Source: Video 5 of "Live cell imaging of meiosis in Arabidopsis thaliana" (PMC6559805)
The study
The authors set up confocal live imaging of male meiocytes inside intact anthers of isolated Arabidopsis flower buds. They follow cell shape, microtubule array, nucleus position, nucleolus position and chromatin, and use these to describe meiosis in wild type and in a mutant of the A-type cyclin TAM.

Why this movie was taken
It is part of the tam case study. Two anthers of one tam mutant flower are filmed side by side in a single field, from late prophase I (diplotene) onwards. Magenta is RFP-tagged tubulin (microtubules), green is the meiotic cohesin REC8 fused to GFP (chromosomes, meiocytes only), blue is chloroplast autofluorescence. In the paper, meiocytes lie in the central part of the pollen sacs, next to tapetum cells. One frame was acquired every 10 min; the printed clock runs from 0 to 790 min, with 0 being the start of imaging. White arrows and an asterisk were added by the authors. The scale bar length is not stated.

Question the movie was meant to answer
How do microtubules, nuclei and cell shape change over time in tam meiocytes, and do all meiocytes behave alike?

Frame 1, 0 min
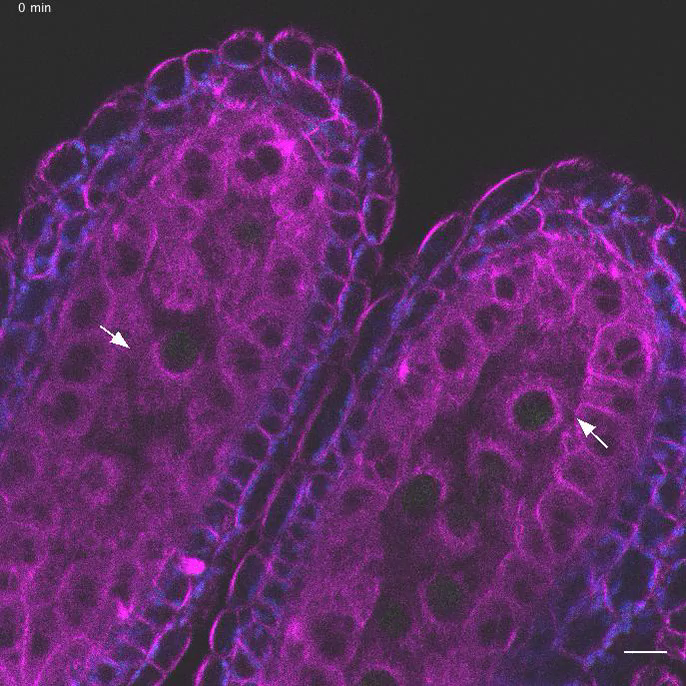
Each lobe is a pollen sac. An epidermis and chloroplast-bearing wall layers enclose a nutritive tapetum, and male meiocytes lie in the centre. Tapetal nuclei exclude tubulin and lack REC8, and several tapetal cells show paired dark nuclei, as expected of a tissue that becomes binucleate. REC8-GFP identifies the meiocytes because this cohesin holds sister chromatids together only in meiotic cells.

Normally, a meiocyte gathers its microtubules around the nucleus in late prophase I. After the nuclear envelope breaks down, it reorganises them into a spindle, separates homologues, and then separates sister chromatids in a second division. Cyclin TAM partners with CDK to drive this sequence. In other work, loss of TAM slows meiosis and often ends it after the first division, leaving dyads. The movie tests whether microtubules, nuclei and cell shape still change in step without TAM, and whether neighbouring cells agree.

The marked meiocytes are still in prophase I: REC8 is faint and spread through round nuclei, and no spindle is present. Microtubules nearly encircle the nucleus in the right anther's marked cell, but are concentrated in a crescent along one side in the left anther's. The right cell is probably slightly further along, although a single optical section could exaggerate the difference.

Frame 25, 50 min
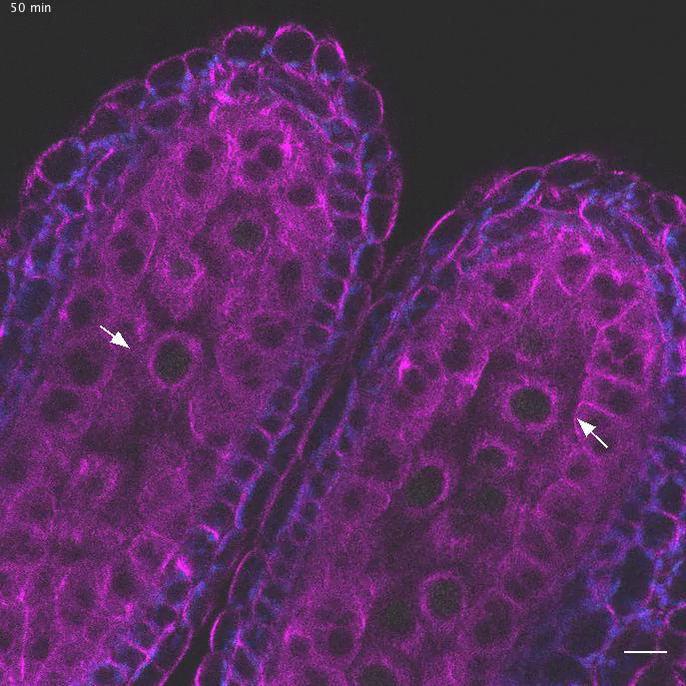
The meiocytes are closing their microtubule arrays around the nucleus, still in prophase I. In the left anther's marked cell, the one-sided crescent persists for about 30 min, then extends around the nucleus into a nearly complete ring by 50 min. The nucleus also lies slightly further from the dark gap at the cell's edge, so it may be moving toward the cell centre as microtubules fill in on its bare side; slight focal drift could contribute.

Plant meiocytes lack centrosomes, and in other plant cells the nuclear surface nucleates microtubules. New nucleation there, or capture of existing filaments, could complete this ring.

The right marked cell has kept its ring throughout, supporting the idea that it started further along. Several of its neighbours are now more fully encircled too. Every clearly sectioned meiocyte nucleus still excludes tubulin and holds faint, diffuse REC8, so envelopes are probably intact. Without TAM, this perinuclear gathering still happens, though not simultaneously between the marked cells.

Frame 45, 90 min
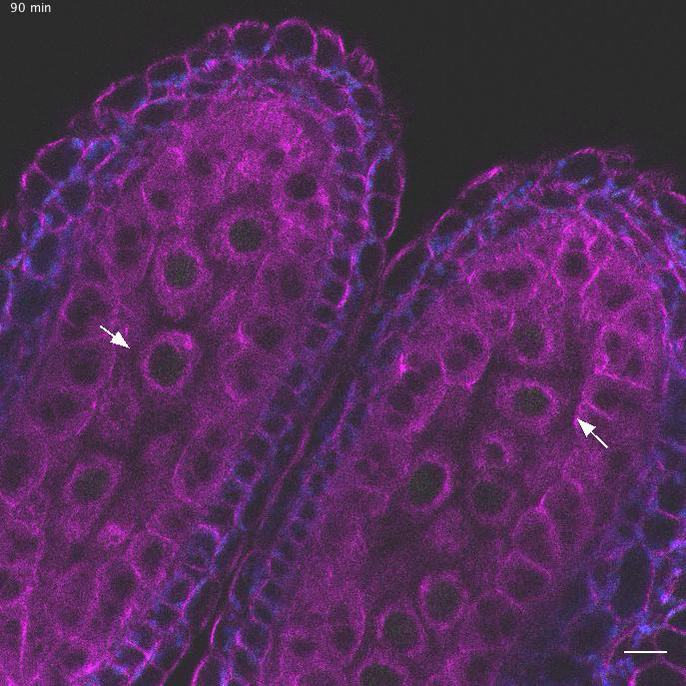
The meiocytes are still holding in late prophase I, with microtubules caging the nucleus and no spindle yet. Both marked cells have kept closed perinuclear rings, so the left cell's move from crescent to ring was a lasting change. From about 70 min its ring thickens on the side facing the dark gap, the formerly barer side, probably through further nucleation or bundling there. REC8 stays faint and diffuse inside nuclei that still exclude tubulin, so envelopes are probably intact and chromosomes not yet strongly condensed.

The plane jumped between 80 and 90 min: tapetal and epidermal cells changed outline together. The right marked nucleus's smaller, more oval profile is therefore probably a different slice, not shrinkage. The new plane does reveal several more ringed meiocytes in the left anther, suggesting that the two anthers are now at similar stages. The right cell's ring has lasted at least 90 min, so without TAM this state is prolonged, though only a wild-type comparison could show whether abnormally so.

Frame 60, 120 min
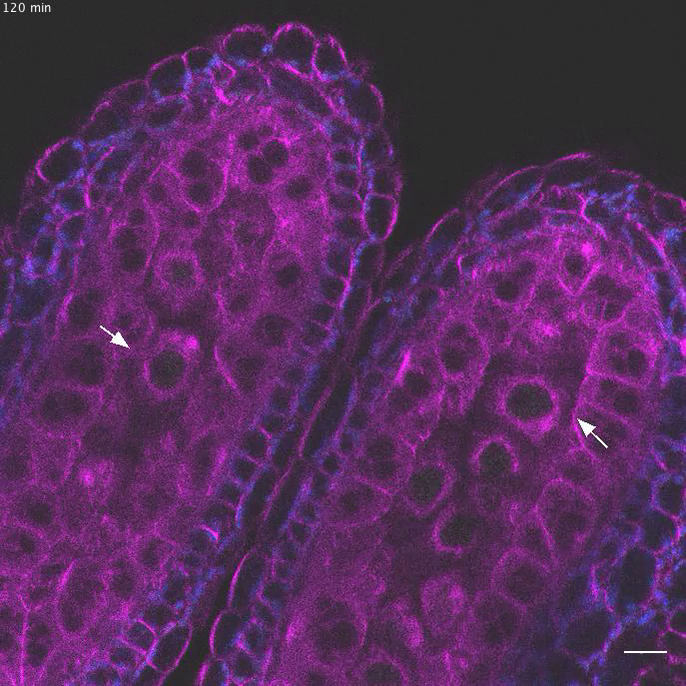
The meiocytes remain in late prophase I, with tubulin still caging intact-looking nuclei and no spindle in either marked cell. The right marked cell keeps its closed ring, which has now lasted at least 120 min. Its nucleus regains a large, round profile, supporting the earlier reading that the small oval was a different slice rather than shrinkage.

In the left marked cell, the thickening on the side facing the dark gap has condensed into a compact, bright tubulin patch beside the nucleus, while the rest of the ring looks thinner. Filaments may be bundling or nucleating locally there. Because the nucleus still excludes tubulin, this is probably not a spindle pole at work, and the thinner ring may partly reflect another plane shift by 120 min, which also removes a ringed neighbour from view.

REC8 is still diffuse, with no resolvable condensed chromosomes, but it has fallen to roughly half its starting strength in both marked nuclei, through bleaching or cohesin release. The marked cells therefore share a stage but differ in how evenly they distribute microtubules.

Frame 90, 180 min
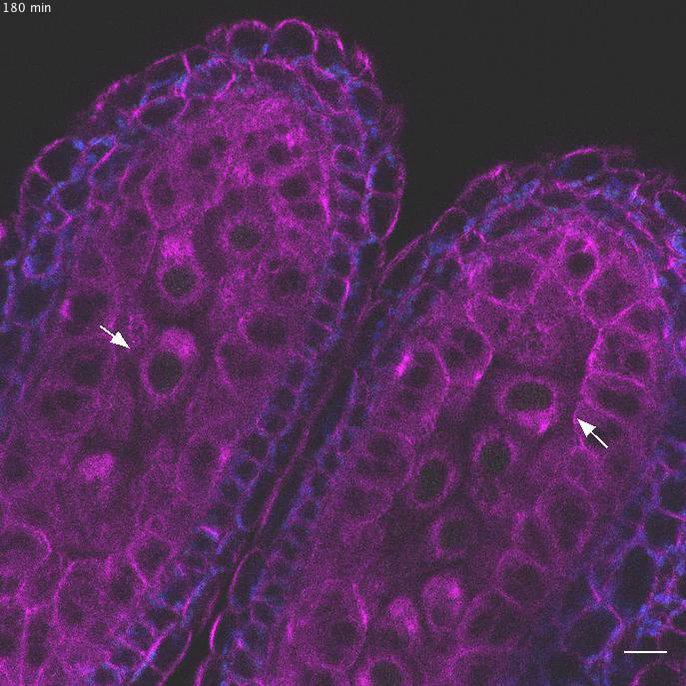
The meiocytes are now polarising their microtubules, massing them on one side of nuclei that are still intact. In the right marked cell, the side of the ring away from the anther tip thickens from about 130 min. By 160–170 min it forms a broad tapering cap, which remains as a narrower wedge at 180 min, while a thinner ring still encloses the rest of the nucleus. In the left marked cell, the compact patch spreads into a broad cap, and a meiocyte nearer the tip gains one from about 150 min. The contrast noted at 120 min was therefore largely one of timing.

The caps face the tip in the left anther but away from it in the right marked cell, arguing against one tissue-wide cue. Local nucleation or bundling probably builds them. The right nucleus now looks flattened beneath its cap, perhaps pressed by it, though slice depth could contribute.

Nuclei still exclude tubulin, so these caps are not working spindles. In the study's wild-type movie, one-sided arrays precede the rings, which then stay even for more than four hours until the envelope opens. A ring that polarises again is therefore probably tied to the loss of TAM. REC8 remains diffuse but is now well under half its starting strength. In other work WAPL strips much REC8 from chromosomes in late prophase (PMC6465247), but bleaching would look similar.

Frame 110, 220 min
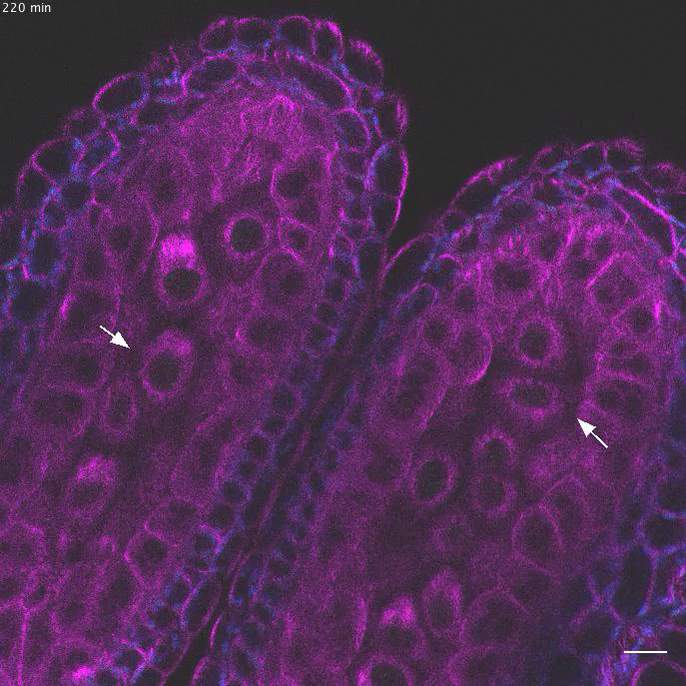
The meiocytes are holding their one-sided microtubule caps beside intact nuclei, so polarisation is lasting but has not led to spindle assembly. The right marked cell still has a strong tapering cap at 210 min. Its smaller, more evenly ringed profile at 220 min is probably a different slice, because the surrounding tapetum changes with it and a ringed neighbour comes into view.

In the left anther, the capped meiocyte nearer the tip keeps a dense block of tubulin abutting its nucleus, about as strong at 220 min as at 190–200 min, so the cap is being maintained more than enlarged. Further from the tip, the tubulin patch seen at 180 min now proves to be another nuclear cap. Two right-anther meiocytes deeper in the sac have caps facing the tip, opposite to their marked neighbour's, which further weakens the idea of a shared directional cue.

Other meiocytes keep even rings, so without TAM polarisation is probably uneven between cells. Nuclei still exclude tubulin, indicating continued prophase I, while the diffuse REC8 signal goes on fading inside them.

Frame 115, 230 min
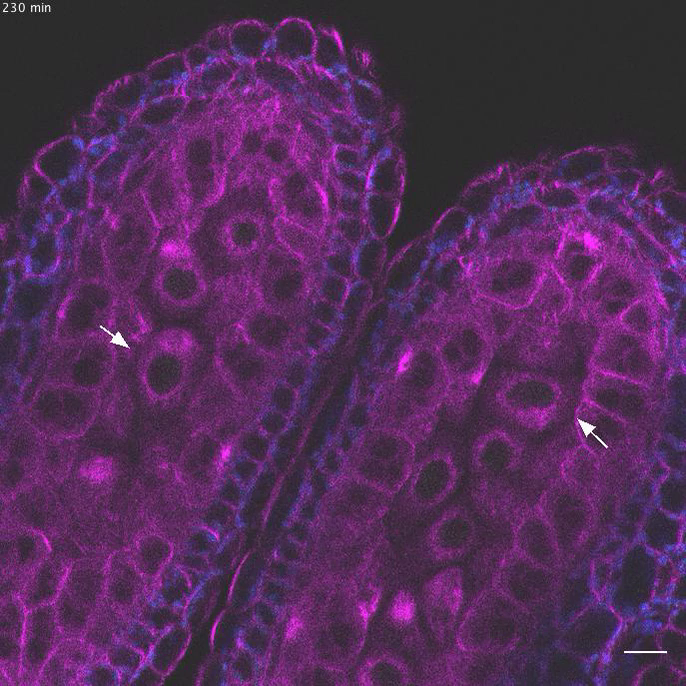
The meiocytes have not visibly advanced: they still hold one-sided microtubule caps or even rings around intact nuclei. Most of the difference comes from a shift in focal plane, since tapetal and epidermal outlines change together.

The new slice does help interpret the caps. The right marked nucleus is large and oval again, with tubulin thicker on the side away from the tip. This supports the view that its even, smaller profile at 220 min was a different section and that its polarity persists. The left marked cell keeps its broad cap facing the tip. Deeper in each anther, a capped meiocyte is now cut through its tubulin mass with little or no nucleus in view, so these caps are three-dimensional accumulations beside the nucleus rather than flat rims. The smaller patch in the left meiocyte nearer the tip is therefore not good evidence of disassembly.

Nuclei still exclude tubulin, so prophase I continues without a spindle. REC8 is now a weak, diffuse trace, about a quarter to a third of its starting strength in the marked nuclei, so it can say little more about chromosome condensation.

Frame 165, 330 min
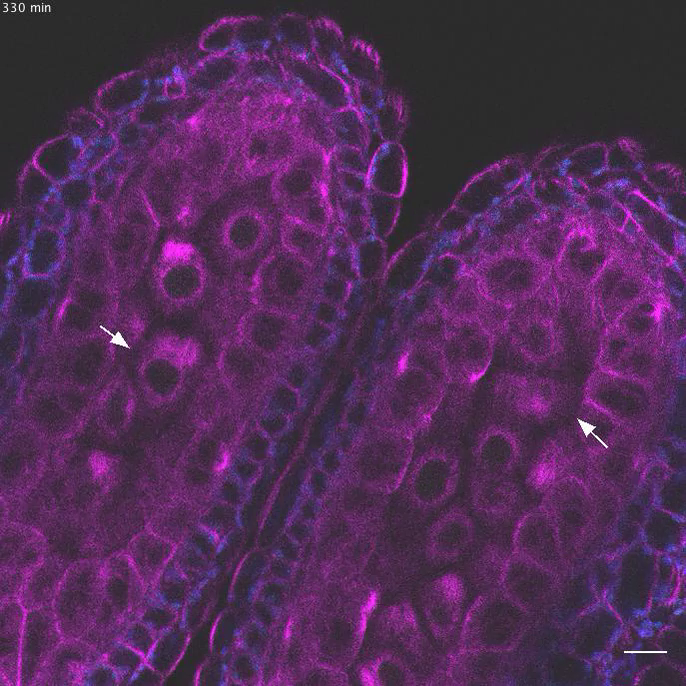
The meiocytes remain held in a polarised prophase state, with microtubules massed beside intact nuclei and still no spindle. The left marked cell's cap persists throughout and looks broader and denser by 330 min, its nucleus lying on the opposite side, so bundling or nucleation there probably continues. The capped meiocyte nearer the tip looks weak at 280–290 min but has a dense block again by 310–330 min; with tapetal outlines changing too, this is better explained by slice depth than by disassembly and rebuilding.

The right marked cell keeps its cap away from the tip through 290 min. Its nucleus then shrinks in profile and is lost by 330 min, leaving a tubulin patch. Envelope breakdown is possible, but a different section is likelier, because a neighbouring tubulin mass and a ringed cell come into view at the same time.

Other meiocytes still have even rings. Caps lasting roughly 150 min or more suggest that, without TAM, cells polarise their microtubules long before dismantling the envelope.

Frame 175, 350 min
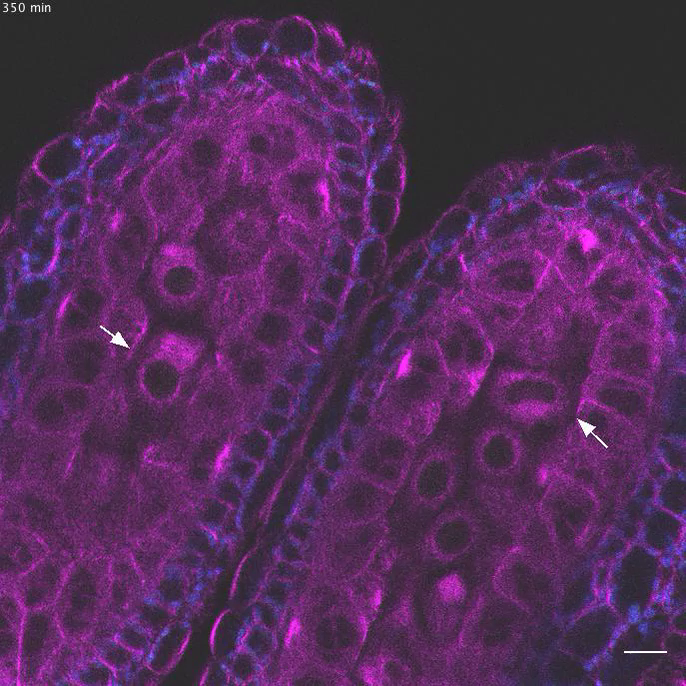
The right marked meiocyte is still in polarised prophase with its nuclear envelope apparently intact. Its nucleus, missing from the section at 330 min, returns as a faint tubulin-free oval at 340 min and a clear one at 350 min. A disassembled envelope would be unlikely to recover this way, and tapetal and epidermal outlines change too, so this settles the doubt in favour of a different slice.

This nucleus is elongated parallel to its cap, which still lies on the side away from the tip, while thinner tubulin covers the opposite face. The flattening first noted at 180 min is therefore probably real, perhaps from microtubules pressing on the nucleus or from the cell's own shape.

The left marked cell keeps its broad cap facing the tip. Its capped neighbour nearer the tip shows a smaller block, probably because of depth. Three right-anther meiocytes retain fairly even rings, so polarisation remains uneven among cells of one sac. No spindle or condensed chromosomes are visible.

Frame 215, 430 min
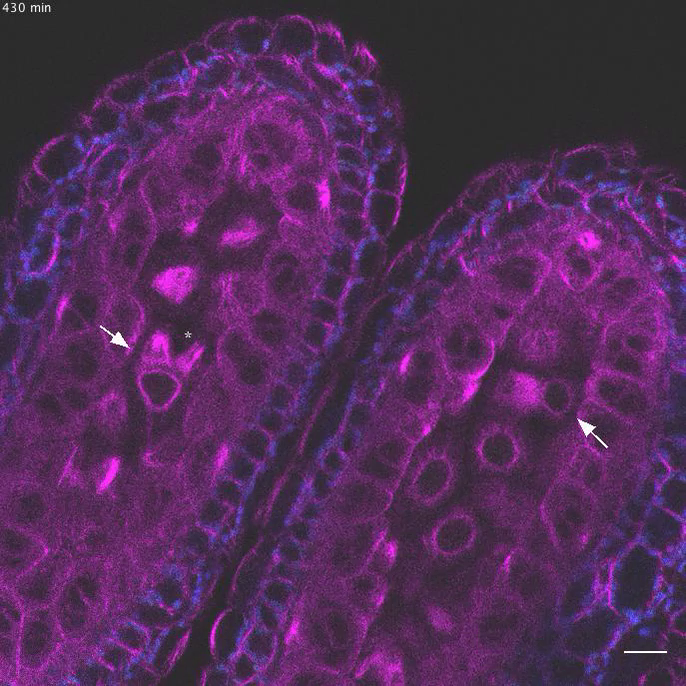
The left anther's meiocytes are rapidly rebuilding their microtubules, and some have probably begun forming spindles. Nearer the tip, a capped nucleus and a ringed one are still visible at 410–420 min, but by 430 min both cells contain compact, tapering tubulin masses without nuclear outlines. Envelope breakdown is likely, although the section has shifted slightly.

The marked left cell takes a different course. From about 360 min its cap notches, then splits into two lobes, and by 430 min it forms two prongs beside a sharp perinuclear ring. The nucleus still excludes tubulin, so these bundles have formed outside an apparently intact envelope. The study's other tam movie shows similar lobed masses beside intact nuclei, while its wild-type meiocytes pass from even rings to spindles without them. This supports the view that loss of TAM uncouples microtubule reorganisation from breakdown.

In the right marked cell, the nucleus shifts toward the neighbouring tapetum as tubulin masses on its opposite side by 400 min, so cap polarity is not fixed. Its neighbours keep even rings. The right cell's apparent early lead did not predict spindle timing: the left anther is now ahead.

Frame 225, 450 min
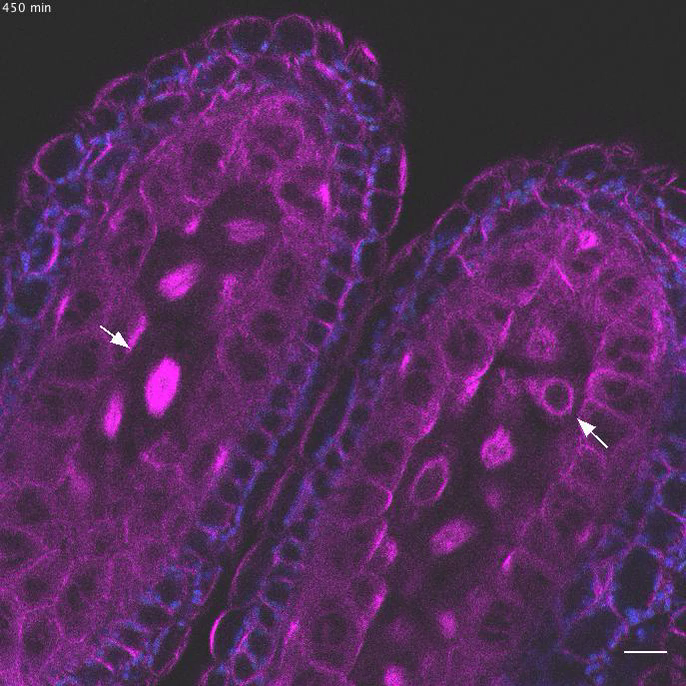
The meiocytes are now breaking down their nuclear envelopes and building spindles, abruptly after hours of polarised prophase. In the marked left cell, the dark nucleus, sharp ring and two prongs present at 430 min are replaced by one dense tubulin mass at 440 min, which narrows into a tapered spindle by 450 min. Tubulin fills the former nuclear position, so the envelope has probably opened and let microtubules reach the chromosomes. The prongs did not persist as separate spindles; their microtubules were probably absorbed or disassembled, although a slight plane shift may hide remnants.

In the right anther, one ringed nucleus shrinks and fills with tubulin from 440 min, becoming spindle-like by 450 min, while a neighbour fills only by 450 min and another keeps its ring. The marked right cell also keeps its nucleus, but its large cap thins around a sharper ring, possibly from redistribution or depth. Breakdown is therefore staggered within a sac. CDK activity with other cyclins probably suffices for entry without TAM.

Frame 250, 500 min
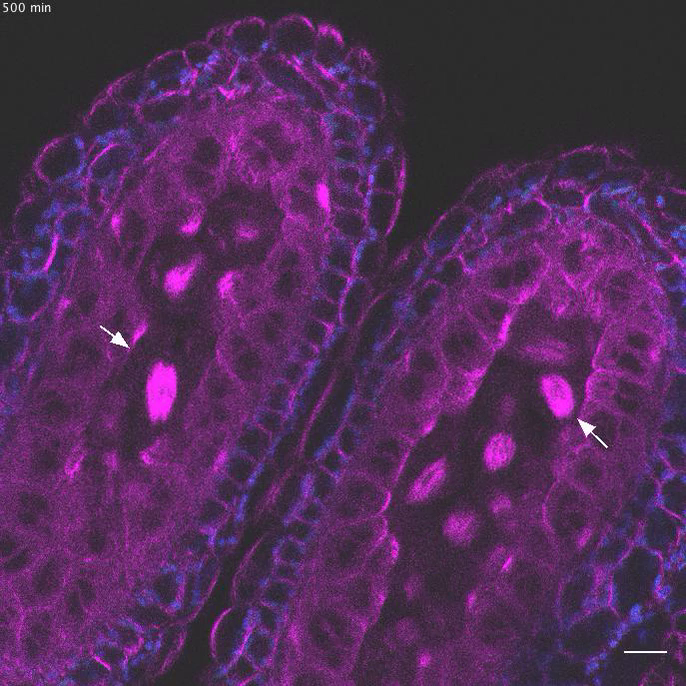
The right anther's remaining ringed meiocytes have now broken down their nuclear envelopes, and most visible meiocytes in both anthers hold spindles. The marked right nucleus and the ringed one deeper in the sac both go from clear tubulin-free ovals at 450 min to dense, filled masses at 460 min. A sharp ring came just before breakdown in both marked cells, so the preceding cap thinning was probably real redistribution. The meiocyte nearest the tip follows more gradually, becoming spindle-like by 480 min; its weaker signal at 500 min is probably depth.

Capped and evenly ringed cells all opened within roughly 30 min, so hours of uneven polarisation did not set breakdown timing; a shared trigger is plausible.

The marked left spindle widens into a blunt barrel by 480 min and persists at 500 min, suggesting metaphase I while chromosomes attach. Pale slits within several right-anther spindles may be chromosomes excluding tubulin, but REC8 is too faint to confirm this. No division is visible.

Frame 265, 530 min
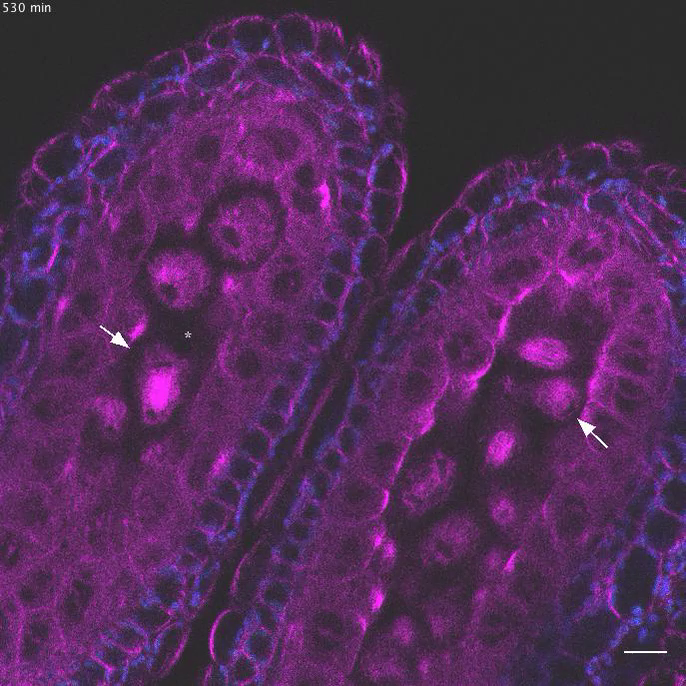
The meiocytes are leaving metaphase I: their spindles are being remodelled and, in some cells, dispersed, suggesting anaphase I followed by telophase I. In the marked left cell, the spindle stays a barrel at 510 min and becomes a narrower, blunt-ended column at 520 min. By 530 min, it is a central tubulin mass within a fainter halo. A small tubulin-free spot at the end away from the tip, and a thin slit at the opposite end, may be two reforming nuclei. This spindle has lasted about 80–90 min, whereas spindles in the study's wild-type movie disperse after about 50 min, so metaphase I may be prolonged without TAM.

Nearer the tip, one meiocyte's spindle loosens by 520 min, then spreads through a rounded cell with a similar dark spot.

In the right anther, two spindles become blocky and striated by 520 min; one is a loose network by 530 min while others stay compact, so exit is staggered. The marked right cell's fading could be dispersal or depth. The pale slits noted at 500 min are now more probably gaps between parallel bundles than chromosomes. REC8 is too faint to show homologues separating, so segregation is inferred.

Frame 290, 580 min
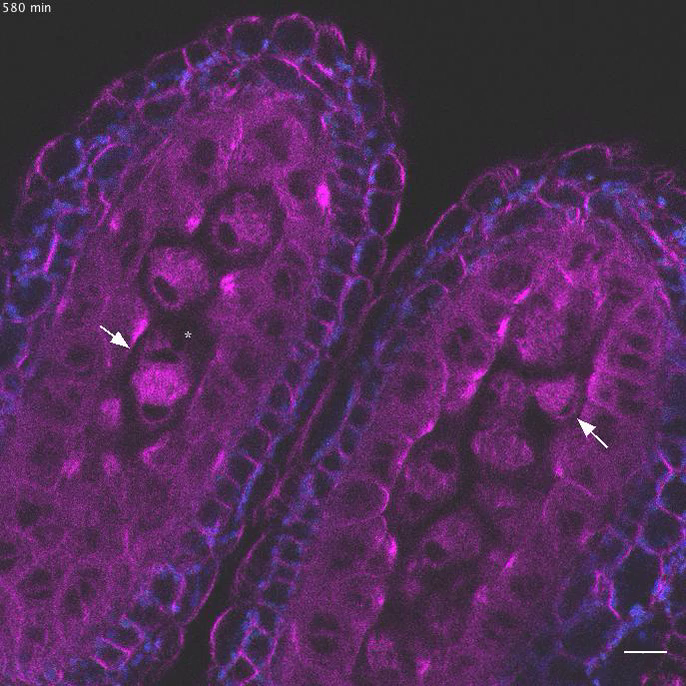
The meiocytes are completing the first division: daughter nuclei are reforming and microtubules occupy the cytoplasm between them. In the marked left cell, the dense tubulin mass spreads into a broad band by 550 min, with a tubulin-free nucleus at each end. Both nuclei grow more distinct by 580 min, supporting the earlier reading of the small dark spot as a reforming nucleus. The intervening band resembles a phragmoplast-like array, which could keep the nuclei apart and perhaps guide a division wall, but no wall is visible.

Nearer the left tip, the small nuclear spots also enlarge as envelopes probably reseal and chromatin decondenses. In the right anther, one meiocyte shows two nuclei by 540 min, whereas the spindle nearest the tip widens only around 550 min and gains opposing small dark spots by 570 min. Exit therefore remains staggered. The marked right cell develops a rimmed nuclear gap beside its tubulin wedge, so its earlier fading was probably real dispersal. Without TAM, nuclei evidently can still separate and reform.

